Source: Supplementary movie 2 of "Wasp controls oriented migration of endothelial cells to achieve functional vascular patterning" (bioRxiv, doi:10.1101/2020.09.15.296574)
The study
The authors film endothelial cells, which line blood vessels, in the trunk of living, anaesthetised zebrafish embryos while the vessel network forms and remodels. They test the role of WASp (gene wasb), a protein that promotes actin nucleation.

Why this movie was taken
It shows the trunk vasculature of an embryo injected at the one-cell stage with Cas9 mRNA and a guide RNA against wasb (F0), at about 44 hours post-fertilization. Single panel, spinning-disc confocal, no control alongside. Black (inverted grey scale): Lifeact-EGFP, endothelial F-actin. Red: NLS-mCherry, endothelial nuclei. The image is rotated, so the corners are black. 51 frames; the printed clock runs from 0 to 500 sec, about 10 s per frame, but the paper does not state the interval and the unit may be mislabelled. Scale bar 25 µm. The clideo.com mark is from video software.

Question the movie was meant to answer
How are the trunk vessels arranged in a wasb-targeted embryo, and what do the vessels and their cells do over time?

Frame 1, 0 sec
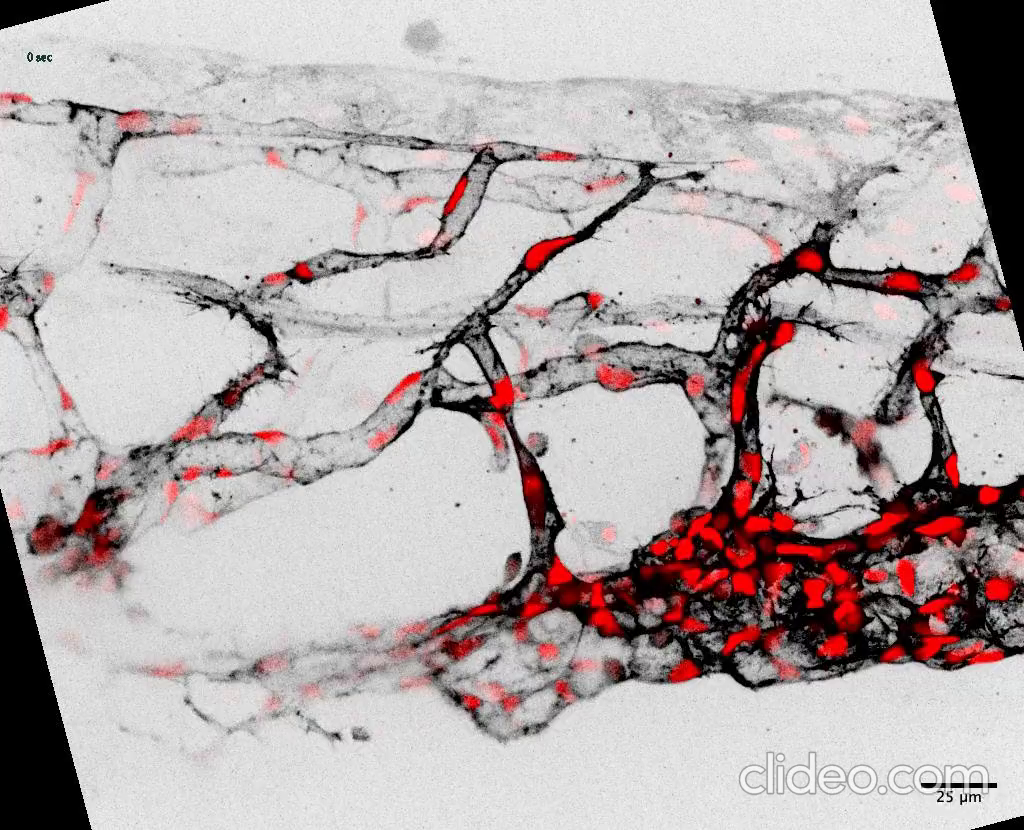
The trunk vasculature is a network of endothelial tubes. Normally, intersegmental vessels sprout from the dorsal aorta, climb along the somite boundaries as tip and stalk cells, and join neighbours dorsally to form the dorsal longitudinal anastomotic vessel. By about 44 hours, in other embryos, this ladder is largely connected and many rungs are perfused. Branched actin, which WASp promotes through Arp2/3, could support migration, junction remodelling and lumen shape. Targeting wasb asks whether the ladder depends on it; F0 cells are probably mosaic for the mutation.

Here the ladder is irregular. Intersegmental vessels bend, fork and connect lengthwise at mid-trunk level, and the dorsal vessel looks uneven and possibly incomplete, although vessels of the left and right sides may overlap in projection. Several segments have paired Lifeact-rich walls around a paler core, suggesting open lumens, while others are thin, dense cords, perhaps unlumenised or collapsed. Endothelial cells also extend filopodia from vessel sides and blunt ends, so they can still build bundled actin and sprouting seems unfinished. Ventrally, crowded nuclei mark the axial vessels and what is probably the caudal venous plexus. One frame without a control cannot tie this pattern to wasb loss, or show whether it is stable.

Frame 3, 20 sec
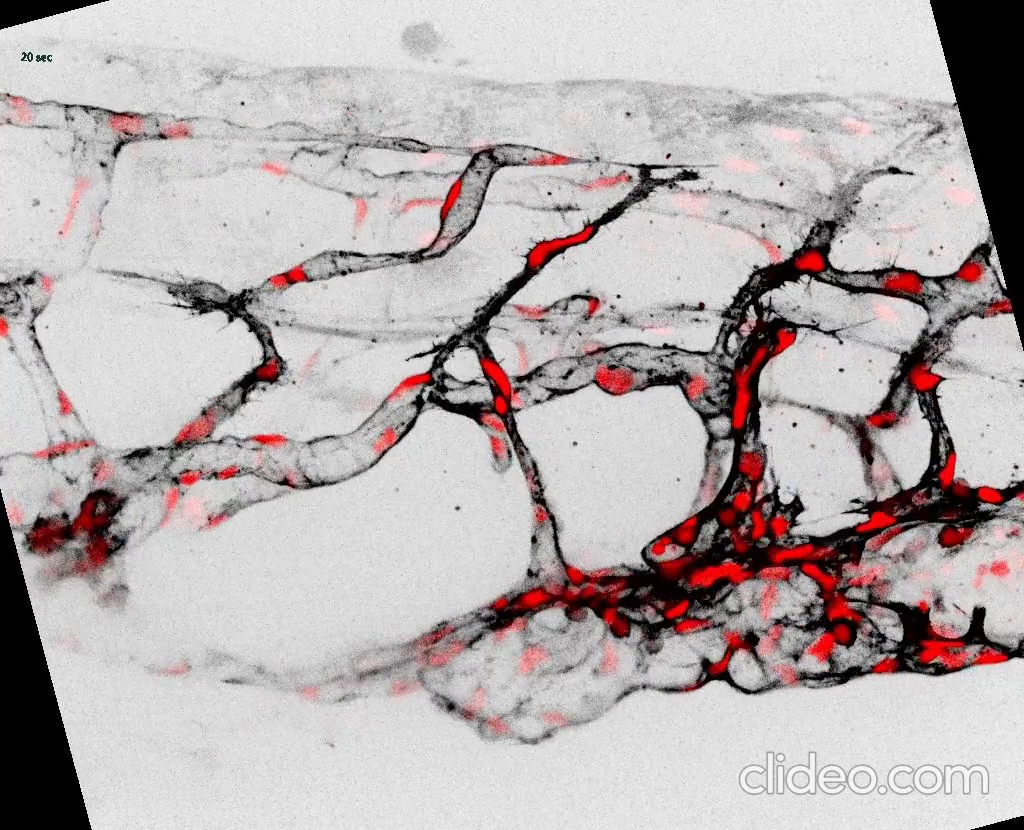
A cell of the central intersegmental vessel divides, while the network as a whole keeps its layout. At the start NLS-mCherry fills the dark, swollen lower segment, as when the nuclear envelope has broken down; one frame later two compact nuclei lie along the vessel. The segment then becomes a slender, paler stalk, perhaps as the daughters spread, although part of the vessel may be leaving the imaged depth.

In the ventral plexus the dense sheet of nuclei and F-actin opens into pale compartments bounded by Lifeact-rich walls, some holding rounded cells. Lumens could be inflating as cells spread or leave, but a shift in imaged depth could also thin the crowd, and might explain why the fine ventral processes fade.

So much change in 20 seconds is implausible. The control movie of the same study prints 10 min per frame, so this clock probably counts minutes.

In the oblique cord, the nucleus stretches along the vessel axis. Near the plexus, one sprout base becomes a rounded, actin-lined pouch beside persistent spiky protrusions, so protrusive activity continues in this wasb-targeted embryo.

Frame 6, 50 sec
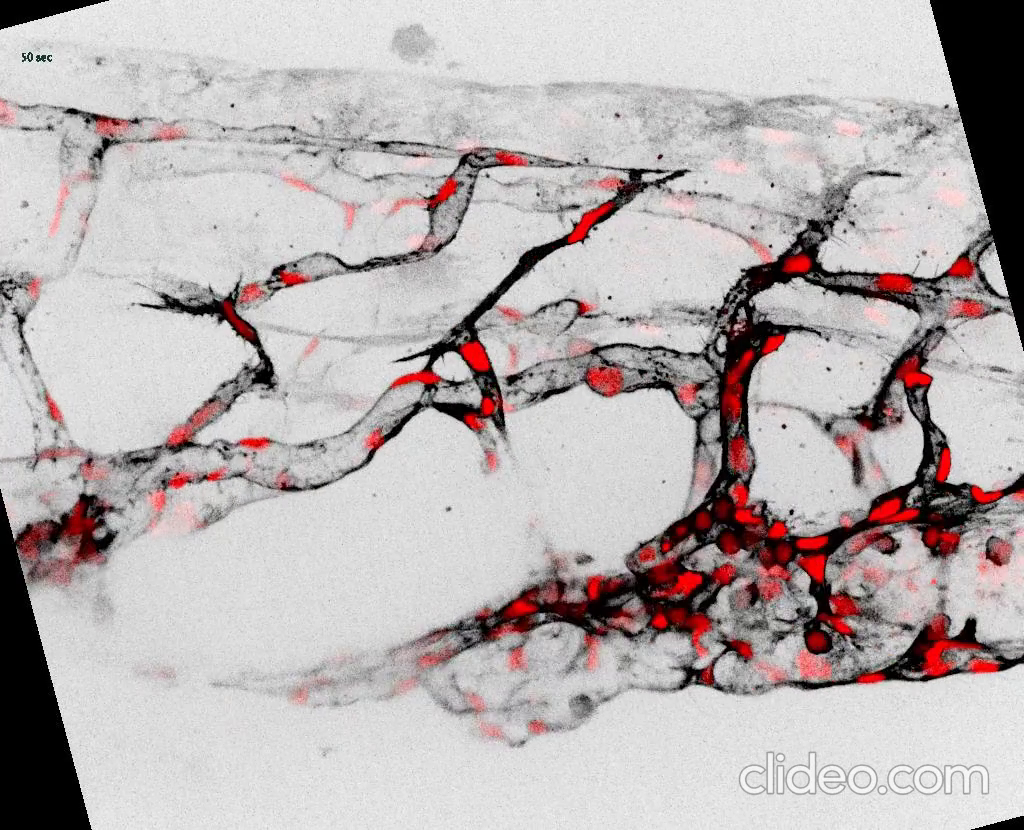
The slender central intersegmental vessel loses its visible link to the axial vessels, but whether the cells detach is uncertain. Its mid-portion pales first, then a gap appears between a tapered dorsal part and a ventral stump that fades. Some cells move as in pruning elsewhere: a nucleus on the dorsal side shifts toward the mid-trunk junction. The two nuclei inside the fading stretch, however, hold their positions and dim where they are, and no retracting tip passes through the gap. That fits the deeper part of the vessel leaving the imaged volume, or cell death, at least as well as withdrawal. In other embryos, some primary intersegmental vessels do lose their aortic connection as they become veins [PMC6737902], so a real loss would not by itself be abnormal.

Elsewhere, endothelial cells still migrate. One nucleus travels from the elbow of the forked vessel to its spiky end, and the oblique cord's nucleus advances dorsally as the cord below it thins. More rounded nuclei collect at the plexus margin, possibly detaching, dying or blood-forming cells. Whether wasb targeting affected this link cannot be judged without a control.

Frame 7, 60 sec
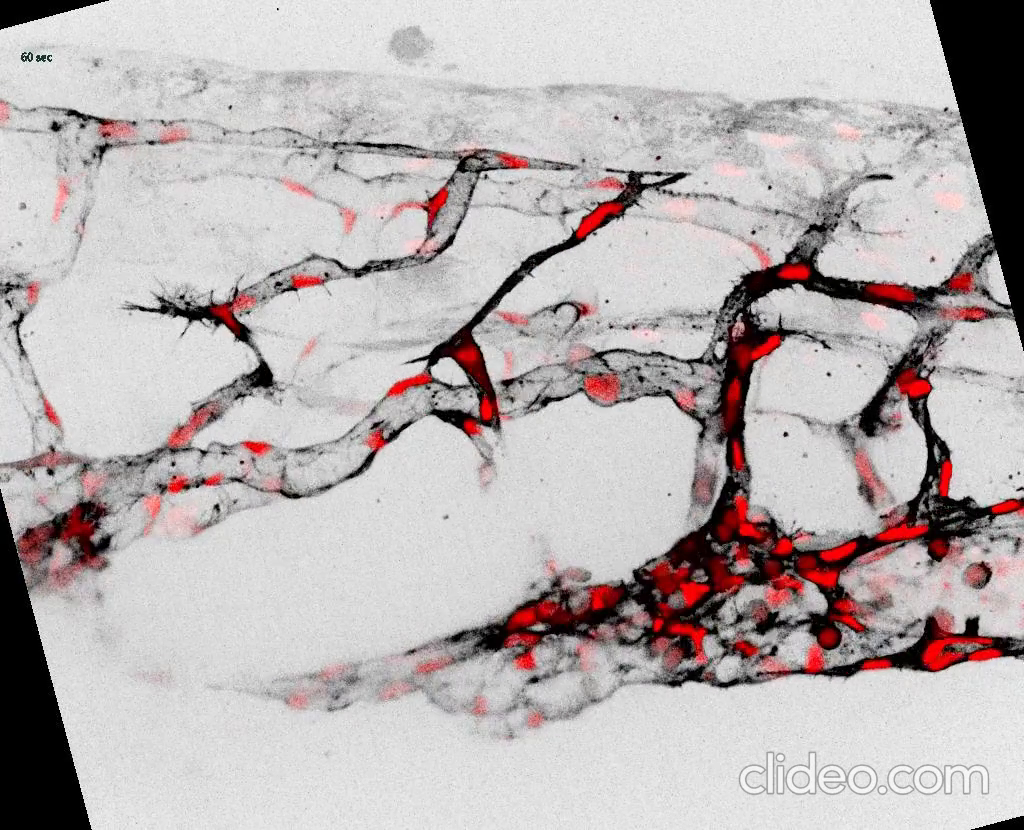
The ventral plexus remodels in opposite directions along its length. Toward the bending column-like vessel, the open compartments shrink into a tight mesh of F-actin and nuclei, and the rounded pouch at the sprout base is lost in that crowd. Farther along, the faint wall between two large compartments disappears, leaving one broad pale space, possibly lumens fusing as cells withdraw. The compartments therefore look changeable, not steadily inflating as I first suggested; altered pressure, cell crowding or a shift in depth could contribute.

The central intersegmental vessel's dorsal part does not shorten, so active retraction is not supported. Instead one of its cells seems to enter mitosis: its compact nucleus gives way to NLS-mCherry spread through an actin-rich cell at the mid-trunk junction. mCherry also begins to spread through a cell of the column, while the nuclei of the column's lower segment become slender and that segment narrows, perhaps losing lumen.

At the forked vessel, filopodia extend farther and the nucleus continues toward the tip, so this cell still migrates, whatever its wasb genotype.

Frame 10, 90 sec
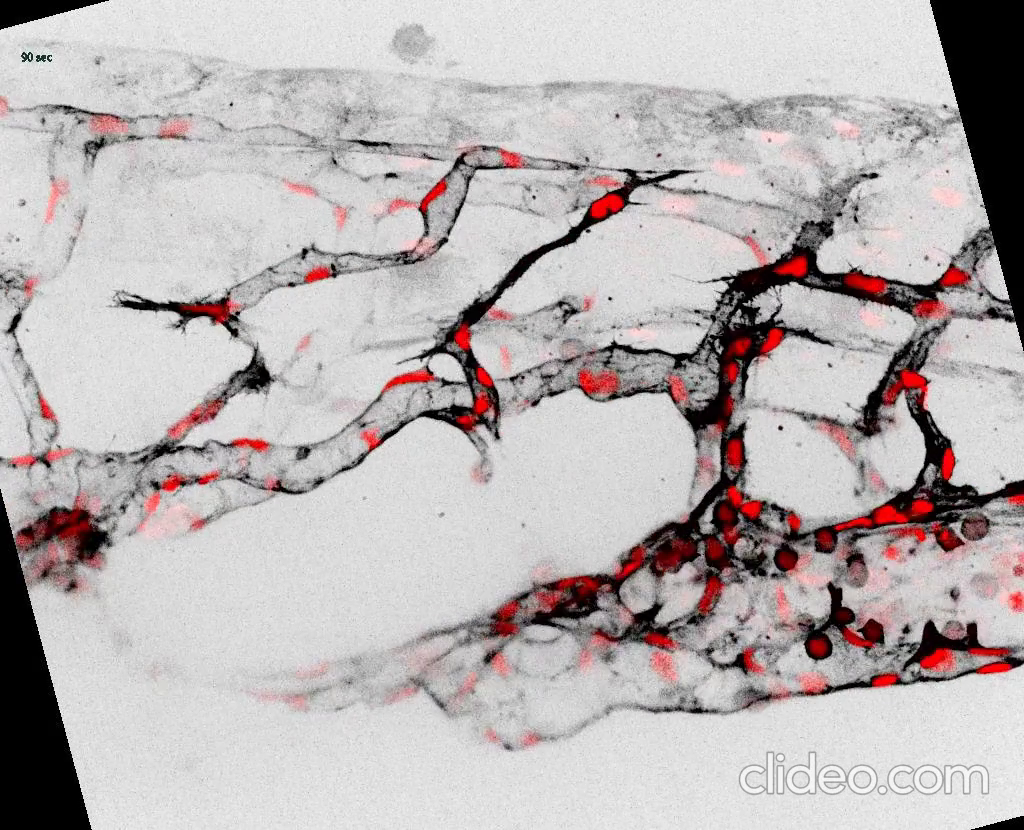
Endothelial cells divide in two vessels at once. In the dorsal part of the central intersegmental vessel, the spread NLS-mCherry resolves into separate compact nuclei, and one probable daughter settles at the oblique cord's base, where the cord thickens. In the bending column, mCherry fills a long stretch of cell body, then several compact nuclei stand in a row, probably one or two divisions. Filopodia bristle from its upper bend afterwards, so division and protrusion go together here, whatever these cells' wasb genotype.

The caudal plexus opens into a broader lumen as its cells lose a partition. A Lifeact-rich strand spanning it first loses its attachment to the dorsal wall, then shortens to a stub beside a rounded cell, probably retracting as in the splitting or fusion of channels elsewhere. Rounded, reporter-positive cells now stand apart and stay intact, which favours blood stem or progenitor cells over dying cells. The tight mesh at 60 sec was therefore transient, although depth may still affect this region.

The forked vessel's tip gathers its spread filopodia into a narrower leading process, with its nucleus stretched behind.

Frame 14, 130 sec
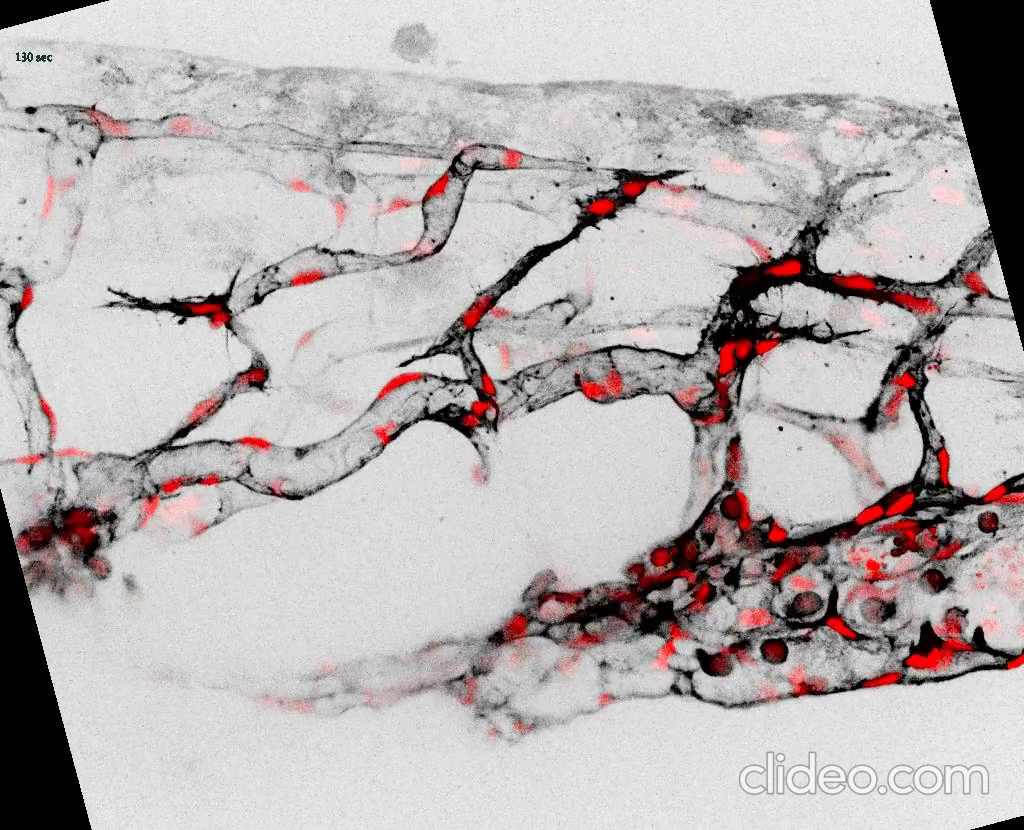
The leading cell of the oblique cord divides while still in the vessel. It rounds up, its NLS-mCherry spreads from the nucleus through the cell body, as happens when the nuclear envelope breaks down, and two compact nuclei then form and separate along the cord. The tip stays smooth while the cell is rounded, then regains spiky protrusions, probably as the daughters respread and resume migrating. One daughter ends nearer the dorsal vessel, adding a cell to the cord. Mitosis normally takes tens of minutes, so this strengthens the case for a clock in minutes.

At the top of the bending column, nuclei cluster as a filopodial process lengthens, consistent with cells moving dorsally. Lower down, a pale gap opens between the column and a slender cell rising from the plexus, so that link is lost or becomes too thin to see.

The plexus is crowded again, so its opening at 90 sec was not lasting. Some rounded cells now sit in Lifeact-ringed pockets, resembling the endothelial niches that hold blood stem cells in other embryos. Small mCherry fragments near its dorsal wall suggest that some cells are dying, despite my earlier emphasis on intact ones.

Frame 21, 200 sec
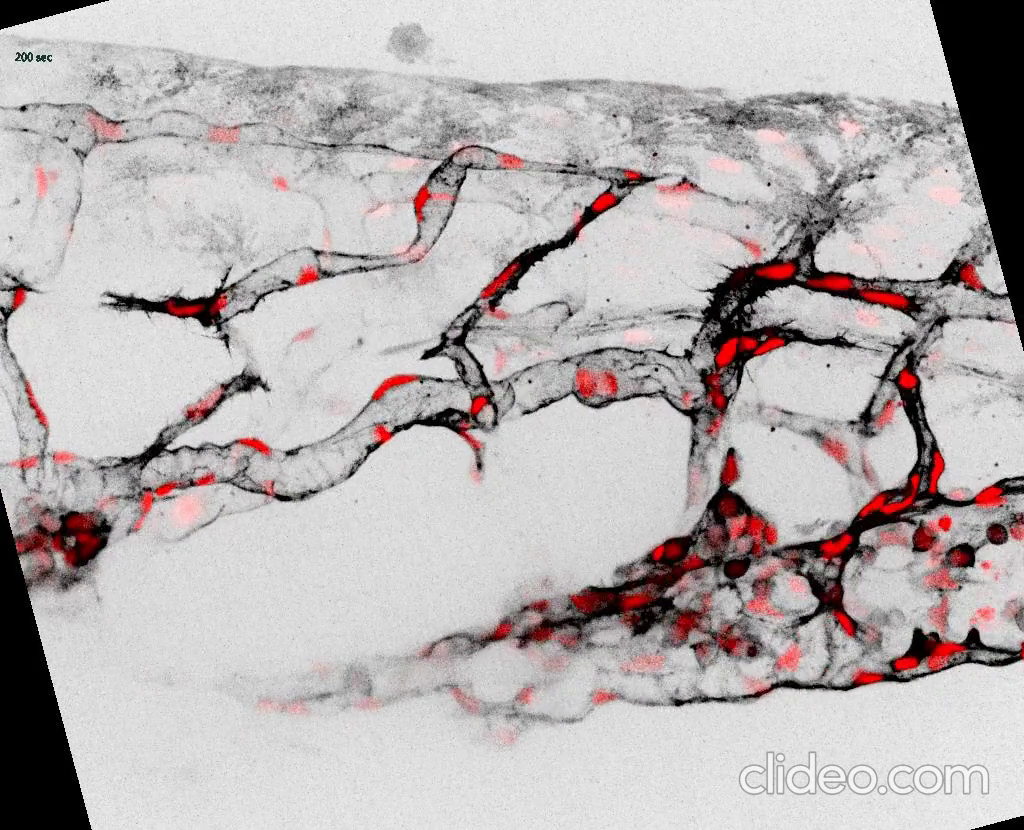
Endothelial cells shift along the wasb-targeted network while most links hold. At the forked vessel, the thread to the lower limb thins to a faint trace between two Lifeact-rich ends but does not break, and the nucleus at the elbow is gone, probably having moved back along the limb. The slender cell rising from the plexus beside the pale lower column stays separate from the column; its tip keeps its level and stays Lifeact-rich.

The oblique cord's upper end already met the thin dorsal vessel in projection. It now joins more smoothly and one daughter's nucleus has moved to the dorsal vessel, as expected if the contact matures into an anastomosis. The column's filopodial process lengthens toward the neighbouring vessel; contact is uncertain in projection.

In the plexus, a short actin spike becomes a branched strand that joins the dorsal wall and thickens, with nuclei in it. Endothelial cells therefore rebuild partitions as well as remove them, probably dividing the lumen into channels. In the wide mid-trunk vessel, a two-lobed nuclear mass becomes two adjacent nuclei. mCherry does not spread through the cell as in the divisions seen elsewhere, so overlapping nuclei moving apart is more likely than mitosis.

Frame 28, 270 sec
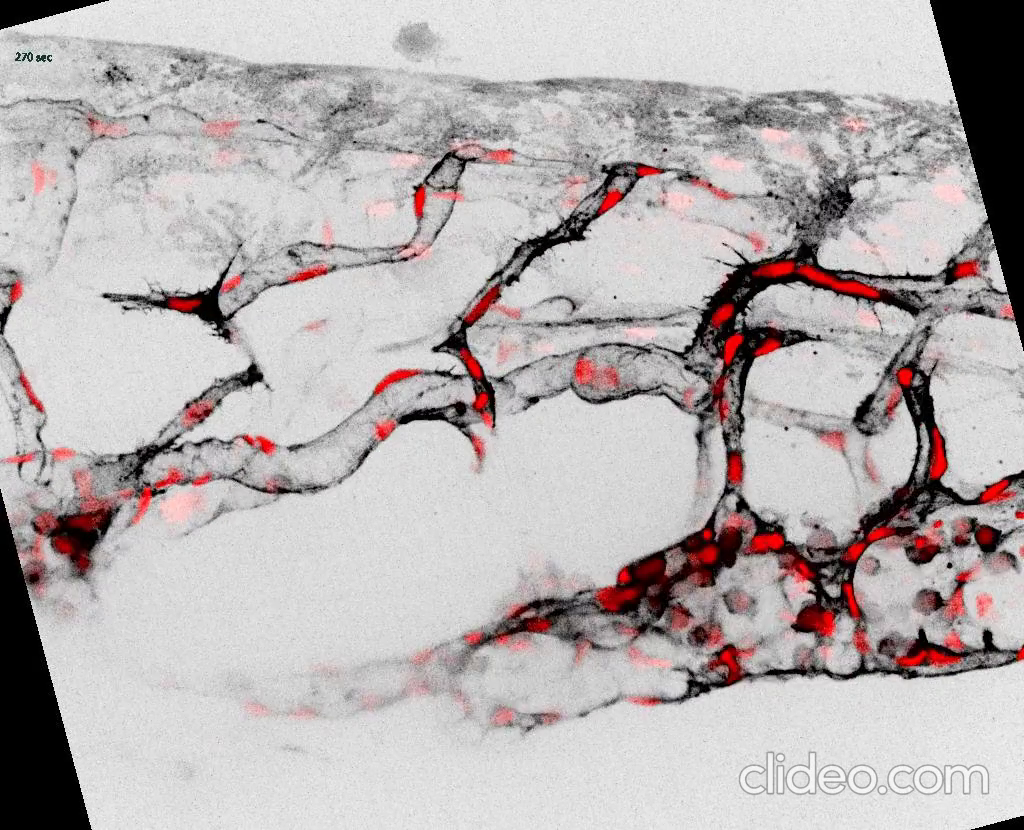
The endothelial network builds a second link to the plexus beside the pale lower column. The slender cell there keeps its tip pointed dorsally. A Lifeact-rich process from the column then bridges the gap abruptly and broadens into a continuous segment with the nucleus inside. This is probably anastomosis by cells approaching from both ends. Meanwhile the column's sideways filopodial process shortens, so it made no lasting contact there.

Lumens also seem to be changing. The cord nearer the tail turns dense and then shows a pale slit between its walls again, so its core may close and reopen. The oblique cord's dorsal end shows paired walls, as expected if its anastomosis is maturing; perfusion is not shown. The thread at the forked vessel stays thin but continuous.

In the plexus, the mesh clears around distinct rounded cells, while the rebuilt partition holds. Lumen formation and fusion thus probably still occur after wasb targeting, although mosaicism may leave functional WASp in these cells.

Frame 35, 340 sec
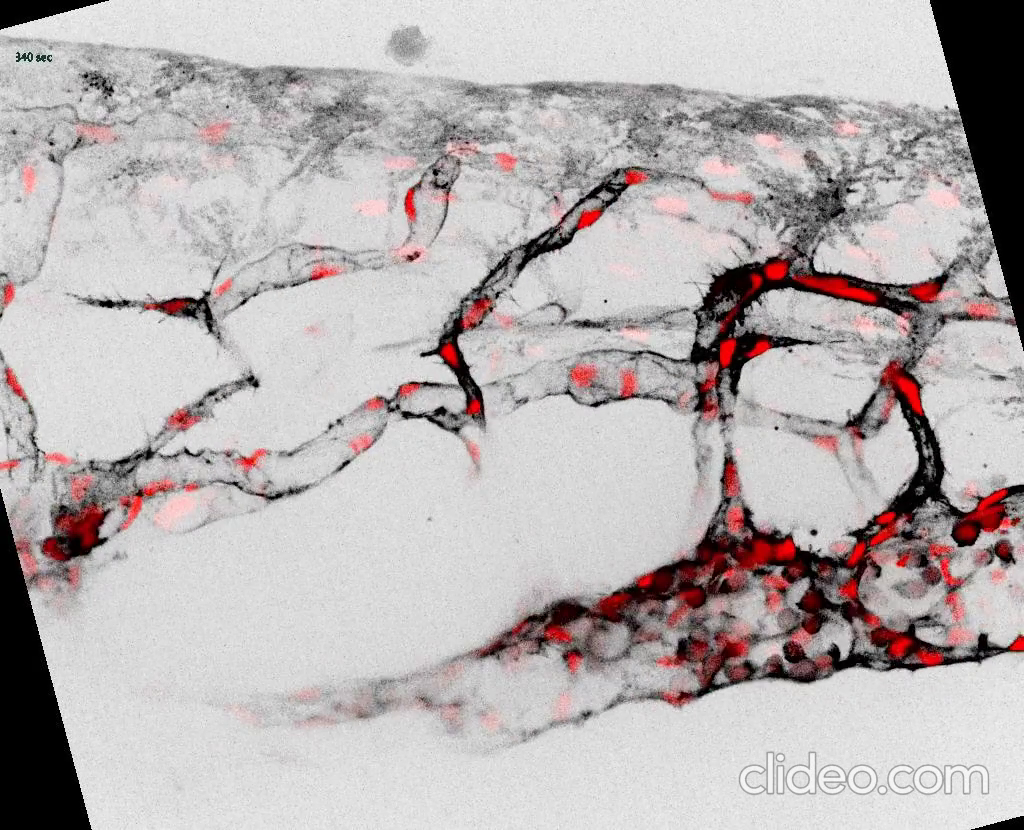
An endothelial cell divides in the wall of an established tube and the tube narrows around it. In the wide mid-trunk vessel, just beside the oblique cord's base, one long nucleus lets its mCherry spread into an actin-rich bulge. Two compact nuclei then appear and a dense F-actin furrow notches the wall between them, while the vessel thins there from about 14 to 8 µm. It is not pinched off. In other zebrafish trunk vessels, mitosis collapses the lumen of single-cell tubes but only narrows multicellular ones [PMC4610218], so this is probably a multicellular tube.

The nuclear pair farther along this vessel has moved apart along it.

In the vessel nearer the tail, a nucleus travels dorsally to the junction with the broad pale vessel. The two look continuous there, so a cell is probably reinforcing or completing a connection. The oblique cord's paired walls extend farther ventrally, consistent with its lumen lengthening. The new link beside the pale lower column becomes slimmer and paler but does not break.

The plexus refills with rounded mCherry-positive cells around the partition, by accumulation, local birth or a shift in depth.

